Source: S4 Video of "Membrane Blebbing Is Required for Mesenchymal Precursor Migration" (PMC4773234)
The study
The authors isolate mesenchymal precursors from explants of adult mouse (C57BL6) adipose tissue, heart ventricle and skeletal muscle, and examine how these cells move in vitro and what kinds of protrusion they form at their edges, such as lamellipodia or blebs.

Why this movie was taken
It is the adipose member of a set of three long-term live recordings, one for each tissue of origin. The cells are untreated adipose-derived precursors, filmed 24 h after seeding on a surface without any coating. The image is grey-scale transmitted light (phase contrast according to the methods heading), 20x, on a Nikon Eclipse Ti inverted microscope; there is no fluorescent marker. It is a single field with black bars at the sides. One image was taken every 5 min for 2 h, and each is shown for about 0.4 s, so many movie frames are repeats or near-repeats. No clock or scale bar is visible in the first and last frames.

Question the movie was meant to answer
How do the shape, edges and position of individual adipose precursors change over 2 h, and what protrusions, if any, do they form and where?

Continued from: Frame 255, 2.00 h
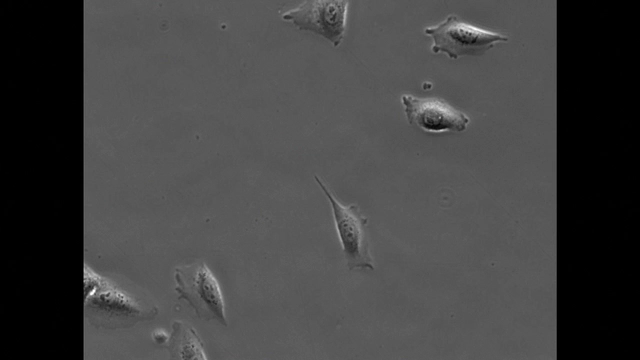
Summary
Adipose precursors crawl by pushing out edges, gripping, contracting with myosin II and releasing old adhesions; those molecules are inferred here, not seen. From 0.08 h the cells replaced edges every 5 min: lamellae spread, scalloped and drew back, while small knobs came and went or recurred at fixed corners. The central cell built a long process by 0.47 h. Releases followed: the spread cell's corner (0.94 h), the top cell's side (1.26 h) and the lower spindle cell's tail corner (1.81 h) let go abruptly, whereas the upper right cell's tether thinned to a beaded thread before it vanished (1.38 h).

Nuclei hardly moved in most single steps, but the small shifts added up. Corrected for drift using settled debris, the nuclei of the top, upper right, spread and lower spindle cells moved roughly a fifth to a quarter of a cell length. The lower spindle cell moved most, half of it in a burst between about 0.86 and 1.1 h while its tail tip stayed fixed; it turned, then released the tail, so its polarity did yield slow crawling. The central nucleus moved about a tenth of a cell length, away from its long process, and the left cell's nucleus barely moved.

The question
Partly answered. Individual cells changed shape and edges continually, but travelled slowly, less than one cell length in 2 h. Flat lamellae with ruffles were clearest on the lower spindle cell (0.39, 0.94 and 2.00 h), the upper right cell's lower side (0.86 h), and the central cell's flank and lower end (1.50 to 2.00 h). Small rounded knobs sat at corners, process tips and rims, most persistently on the upper right cell's outer process (from 0.39 h) and lower outer corner (from about 0.6 h), and on the spread cell (2.00 h). In a companion recording of adipose precursors taken every 5 s, which the authors describe as blebs at the leading edge, knobs of similar size and appearance rise within one interval and sink within about 10 to 20 s. Small blebs are therefore the likelier reading of many knobs here, though steps of 5 min without an actin or membrane marker cannot separate them from compact ruffles in any one case. No large blebs appeared, and one field cannot represent all adipose precursors.

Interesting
First, four cells shifted toward the same side, where three of them repeatedly formed knobs or lamellae; the spread and top cells also released the opposite side. The central cell shifted the other way, so a shared cue is very unsure and chance may suffice. The shifts themselves are fairly sure. Tracking many cells with fixed beads, with and without medium flow, would test it.

Second, the central cell apparently reversed polarity: its extended process thinned and drew back as lamellae opened on its flank and lower end (1.50 to 2.00 h), and the nucleus edged that way. I am fairly sure of the shape change, less of the reversal. Rac activity and paxillin imaging, with longer tracking, would show whether the front moved.

Third, some knob sites outlast any single bleb: two corners of the upper right cell kept knobs for more than an hour. Blebs elsewhere grow for 10 to 30 s and retract over 1 to 2 min (PMC4632591), so these corners may bleb repeatedly, perhaps where the cortex is weak beside an anchored point, or they may be lasting swellings. The persistence is clear, its cause is not. Imaging LifeAct and a membrane marker every few seconds, with blebbistatin, Arp2/3 inhibition or fibronectin coating, would distinguish them.

